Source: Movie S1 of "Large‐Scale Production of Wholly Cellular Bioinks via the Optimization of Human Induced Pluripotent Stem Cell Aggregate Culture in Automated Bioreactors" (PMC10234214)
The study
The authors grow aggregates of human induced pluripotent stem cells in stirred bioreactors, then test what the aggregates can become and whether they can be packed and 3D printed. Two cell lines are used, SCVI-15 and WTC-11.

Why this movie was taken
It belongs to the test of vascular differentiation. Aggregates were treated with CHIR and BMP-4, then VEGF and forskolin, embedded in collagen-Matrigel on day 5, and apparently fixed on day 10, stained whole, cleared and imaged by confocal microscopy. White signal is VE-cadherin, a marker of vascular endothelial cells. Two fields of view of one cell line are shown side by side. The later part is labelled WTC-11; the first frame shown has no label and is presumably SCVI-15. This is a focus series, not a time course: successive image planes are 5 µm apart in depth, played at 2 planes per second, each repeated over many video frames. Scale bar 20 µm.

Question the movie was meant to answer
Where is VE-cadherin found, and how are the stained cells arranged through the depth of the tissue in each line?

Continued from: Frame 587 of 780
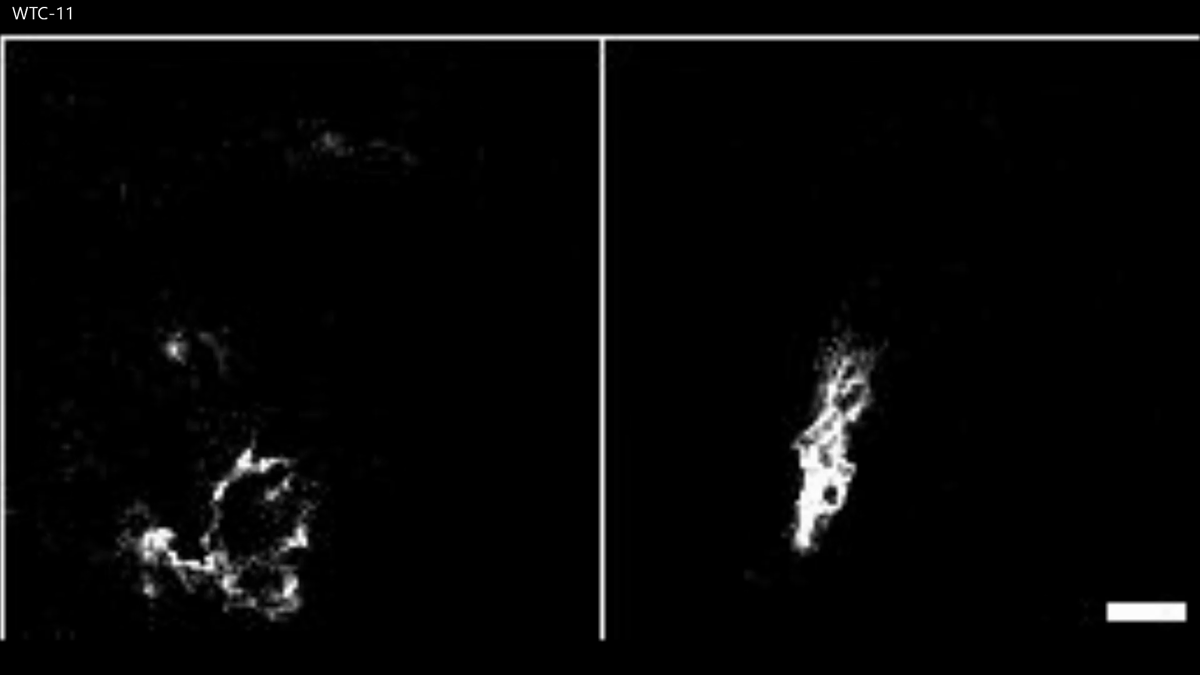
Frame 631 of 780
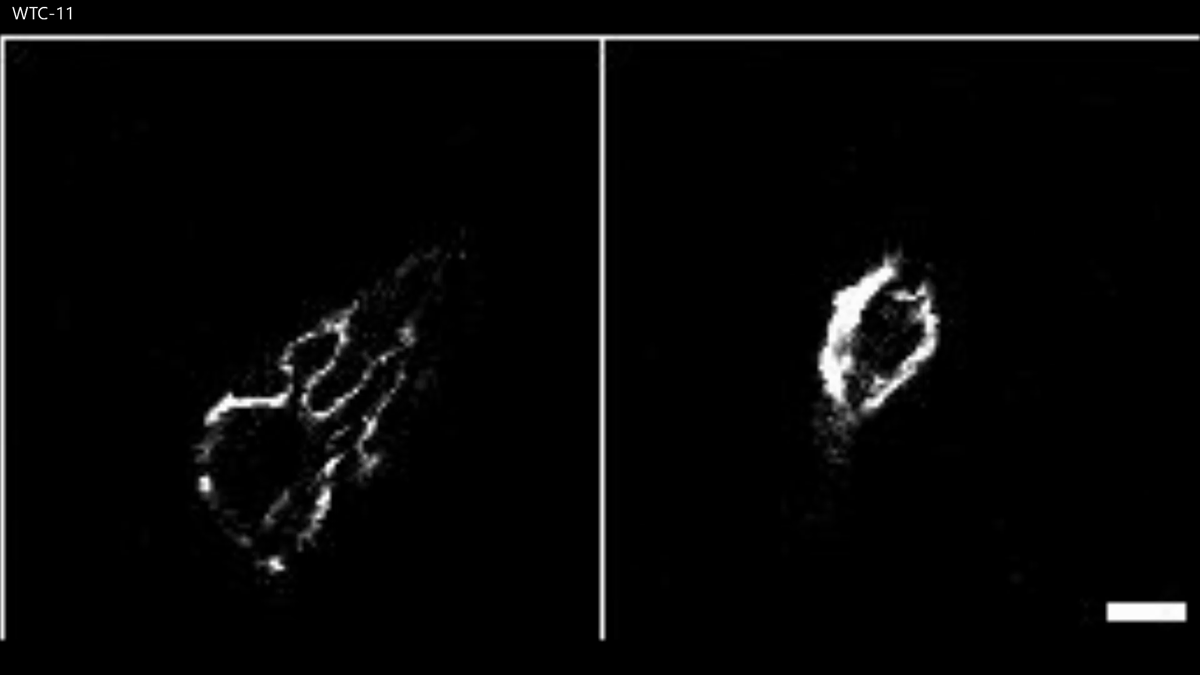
The WTC-11 endothelial cells also surround rounded spaces, as the SCVI-15 cells did. Over 15 µm of depth in the fixed gel, the second field's meshed cord becomes dense, then shows parallel bars between two walls, and finally opens into an oval about 40 by 25 µm. The cord is therefore better read as the curved roof of this structure, with the bars probably junctions between its roof cells. Its earlier 5 µm dark space does not persist, which favours a cell outline.

In the first field, the ring stays open and enlarges to roughly 45 by 30 µm, while the dense cluster and its strand are lost. Faint strands beside it resolve into an extension about 60 µm long, where thin VE-cadherin lines trace slender, aligned loops, the clearest about 30 by 8 µm. These are probably borders of elongated endothelial cells seen face-on in a branch's wall, though separate thin cords are possible. Unstained cells could still fill either space.

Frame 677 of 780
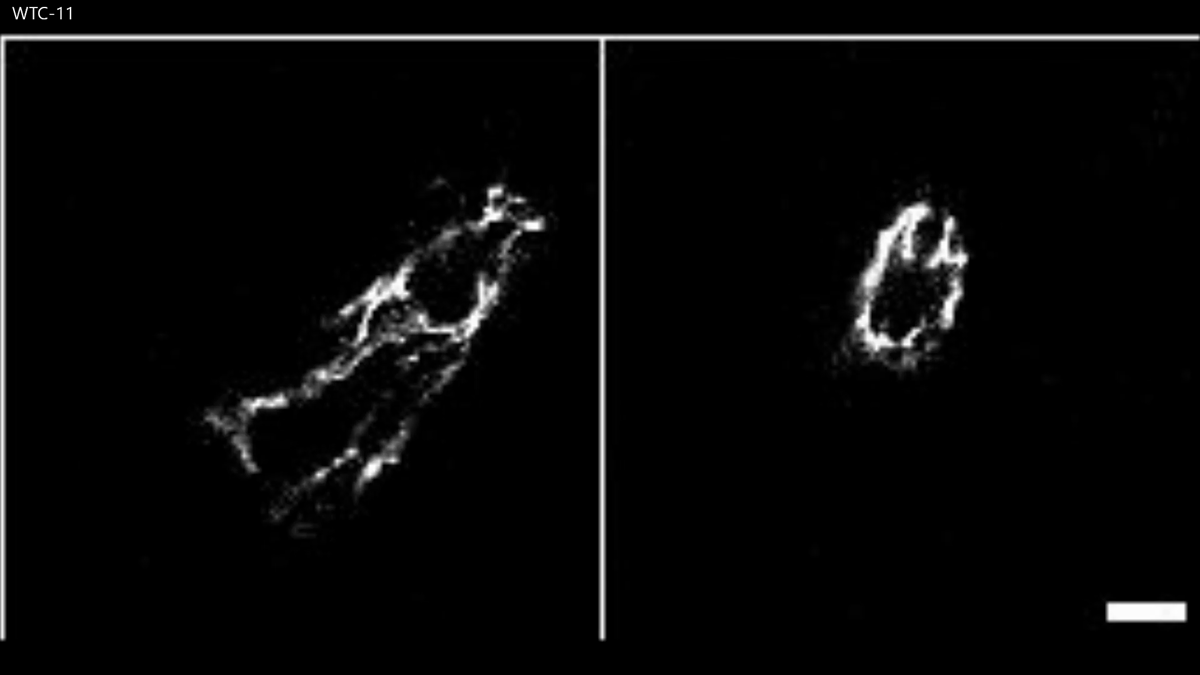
The WTC-11 endothelial cells line one long hollow structure rather than a ring with separate cords beside it. Over another 15 µm of depth in the fixed gel, the slender loops give way to a mostly dark interior, as expected if they outlined cells in the roof. The ring and extension then share one outline, roughly 95 µm long. In places two VE-cadherin lines run side by side, perhaps from elongated cells overlapping in the wall. A partition now sets off a compartment about 30 by 20 µm, while the main chamber's far end opens. The partition could be a fold, a branch mouth or cells spanning the space, and deeper planes must show whether it persists.

In the other field, the oval keeps its size, about 39 by 26 µm, but shifts sideways by some 15 µm, which favours a channel running obliquely. Its thick side thins, probably because the steeper wall is cut more crosswise. Two inward spurs frame a small pocket, perhaps junctions of overlapping cells or a beginning branch. Unstained cells could still fill these spaces.

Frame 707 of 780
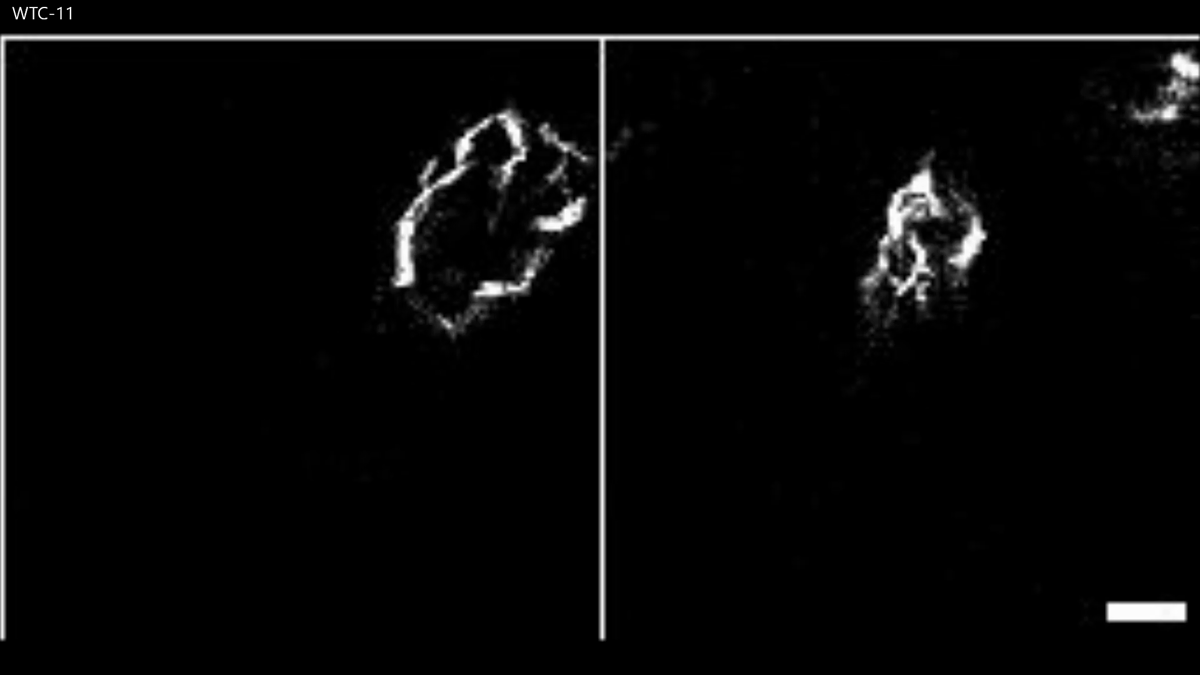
The WTC-11 endothelial wall of the first field most likely belongs to one tube that slants through the gel. Within one 5 µm step nearly all of the long outline is lost, including the end that first appeared as a ring, while the small compartment at its opposite end stays open and the former partition becomes the smooth, closed wall of a ring. One step deeper this chamber measures about 55 by 35 µm and has a bay roughly 12 µm wide. The open space has thus travelled about 80 µm along one diagonal over 30 µm of depth: a ring, then a long outline, then a ring displaced along the same line, as expected if a tube enters the plane at one end and leaves at the other. The partition was probably the tube's floor rising through the plane. A chamber with a long side branch is possible, but it would not explain why the original ring is the part that ends. Wall segments splay toward the field edge, perhaps a branch mouth.

In the other field, the oval fills from one end with VE-cadherin loops and shrinks to about 30 by 25 µm, leaving a smaller space to one side. The plane probably grazes cell borders in the floor. The outline keeps drifting the same way as before, which still favours an oblique channel that narrows or bends, although a closed sac remains possible. A separate VE-cadherin-positive structure enters at the field corner, with no visible connection.

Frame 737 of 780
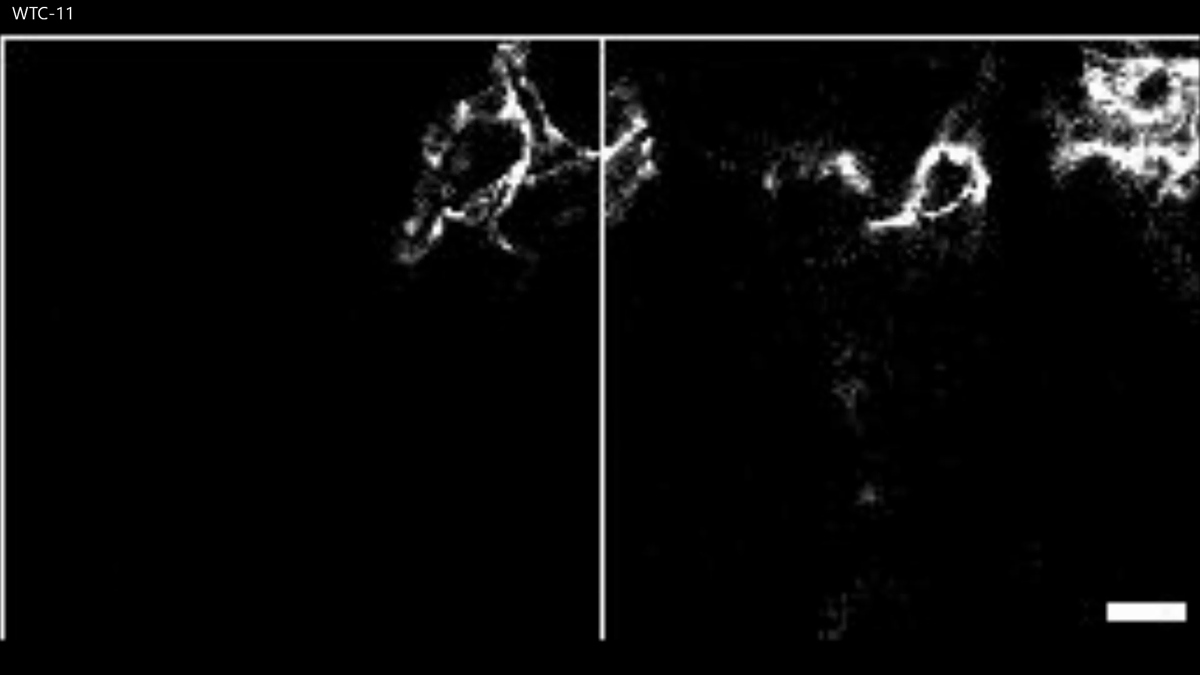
The WTC-11 endothelial wall in the second field encloses an open space again, so the closed sac I raised last time is now less likely. Over 10 µm of depth in the fixed gel, the VE-cadherin loops clear to an oval about 31 by 24 µm, then a smooth ring about 19 µm across with a short tail. The loops were probably a local ledge or bend where the channel narrows. A patch lies about 8 µm from the tail, unconnected here. At the corner, a thick, meshed ring surrounds an 8 µm dark centre beside a second VE-cadherin band, perhaps neighbouring vessels or packed cells.

In the first field, a partition divides the chamber before its main space narrows to roughly 32 by 24 µm. The splayed wall segments become strands meeting at junctions, probably elongated cells joining at a branch point. One appears to cross the panel divider, so its far end cannot be assigned confidently. Unstained cells could still fill these spaces.

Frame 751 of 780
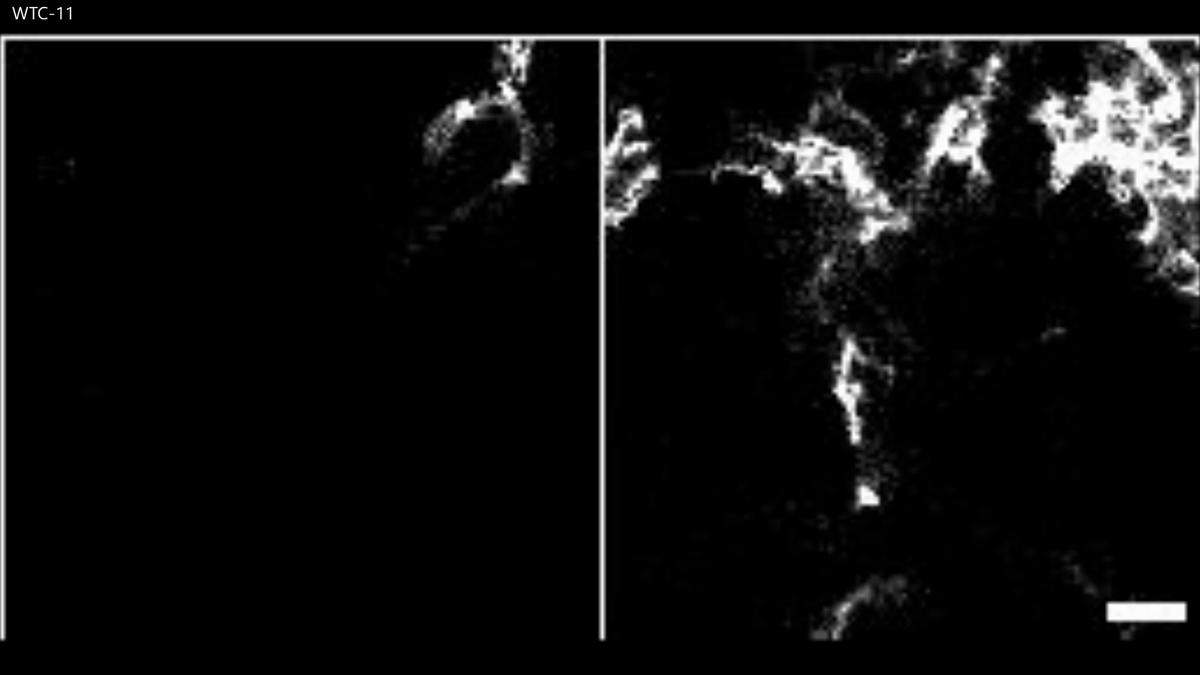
The WTC-11 endothelial cells of the second field now look like a connected network. One step, about 5 µm, deeper in the fixed gel, the separate patch extends into a cord nearly 50 µm long whose end lies where the ring's tail ended, so the 8 µm gap was probably only between planes. Below it, VE-cadherin picks out a thin strand about 25 µm long and a spot in line with it, perhaps a slender branch weaving through the plane. The ring itself contracts to a dense patch with two short legs and a strand reaching toward the field edge, so its channel probably narrows or bends here, though it could also close. The corner ring loses its clear centre to a dense mesh, favouring packed cells or a grazed wall.

In the first field, the chamber thins to an incomplete arc and most of its branching strands vanish; one stub still runs from the arc to the field edge. The piece beyond the divider persists as a mesh, and a fine line now runs from it toward the cord, so it probably belongs to the second field. Signal loss could contribute to the arc's gaps, but the second field brightens over the same step, so the wall leaving the plane is as likely.

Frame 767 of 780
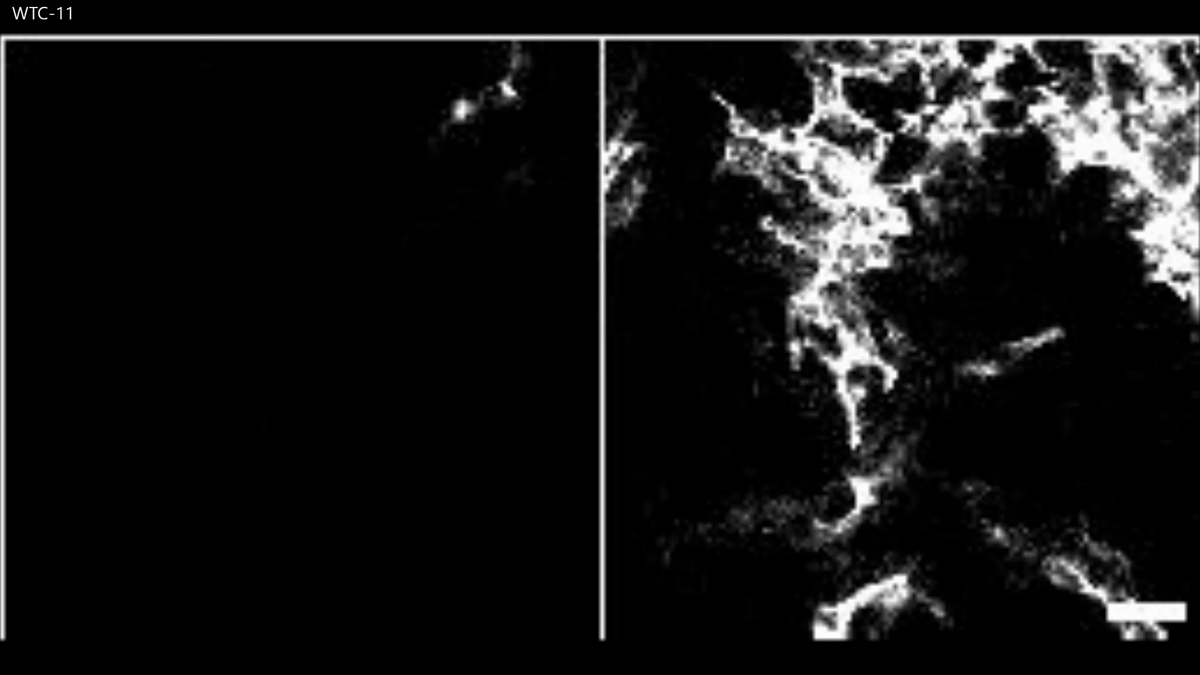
The WTC-11 endothelial cells of the second field join into one broad network. About 5 µm deeper in the fixed gel, the ring's dense remnant, the cord and the corner mass merge into a VE-cadherin mesh around dark, many-sided spaces roughly 9 to 20 µm across. These fit outlines of a joined endothelial sheet seen nearly face-on, though small channels between cords could look similar. It resembles the mesh at the first plane of the other field. A closed end to the ring's channel loses support, because its wall runs into this mesh.

The cord also meets the thin strand below it, giving a nearly continuous path about 90 µm long and supporting the suspected branch. The spot beyond becomes a curved piece, still separated by a faint gap. Nearby, a faint speck lengthens to about 27 µm in two segments, probably a slender cell or sprout tilted through the gel. Near the far edge, two faint traces have become distinct VE-cadherin-positive bands, so more endothelial structures lie at this depth, with no clear link to the network.

In the first field, the arc shrinks to a few dim spots, so its wall probably ends near here or leaves the field, although signal loss remains possible. Unstained cells could still fill the dark areas.

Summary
Human iPSCs treated with CHIR and BMP-4, then VEGF and forskolin, have produced endothelial cells that join through VE-cadherin into cords, rings and branching networks. The tissue is fixed, so the frame numbers mark position in depth and not growth. In SCVI-15, parallel strands and a forking cord (frames 91–121) give way to a ring (151–181). Its wall surrounds a dark space through about 100 µm of depth, with tapering extensions near frames 331–361 and at 467. The other SCVI-15 field is less certain: its ring narrows until the centre closes, then bends into the plane and runs on as a dense patch (467). WTC-11 begins at 571 with a broad mesh in one field and a cord in the other. By 631–677 both have opened into hollow outlines, and each outline then moves steadily sideways with depth, by about 80 µm between 617 and 707 in the first field. Each is therefore probably one tube slanting through the gel. The first tube starts at the mesh and shrinks to spots by 767; the second narrows, reopens at 737, and runs into a broad mesh by 767. Strands seen face-on became the roofs of rounded structures in both lines, so several apparent cords were probably curved endothelial walls.

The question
The movie answers this partly. VE-cadherin appears in both lines and both fields, mainly as thin lines and patches resembling cell borders, unevenly distributed through the gel. In SCVI-15 it outlines strands and branches (frame 91), a ring (181) and a large tapering chamber (467). In WTC-11 it outlines slanting tubes (631–721) and dense networks (571, 767). This supports joined endothelial cells arranged as vessel-like structures, which the authors call lumen-like. In blood vessel organoids made by a similar protocol, capillaries with lumens and pericytes have been described (PMC10492781), but this movie does not prove open lumens, because unstained cells could fill the dark spaces, and 5 µm steps leave some connections unresolved. Two fields per line cannot establish a difference between lines.

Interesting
First, VE-cadherin forms separate dense patches in the SCVI-15 ring at frame 181, but longer, thinner lines at 467. Junctions may mature unevenly along one wall, though cutting angle could explain it; my confidence is low. Finer z-steps with ZO-1 and actin staining would test this.

Second, partitions or inward hooks appear near extensions in both lines (317, 467, 677). They could be branch-mouth folds, cells dividing a channel, or simply the floor of a slanted tube rising through the plane, which is my preferred reading at 677. I am moderately sure they recur, but unsure of a shared cause. Nuclear and collagen IV staining, and live imaging of VE-cadherin reporter cells, would separate these.

Third, each WTC-11 field has a dense mesh at only one end of its series: the first field at its first plane (571), the second at its last (751–767), with a tube leading away from each. The mesh could be endothelium on an aggregate surface or a plexus, with the tubes as vessels leaving it. The pattern is clear, but that origin is a guess; the two stacks may start at different depths or run in opposite directions. Wide-field stacks with nuclear and aggregate-boundary labels would show it.

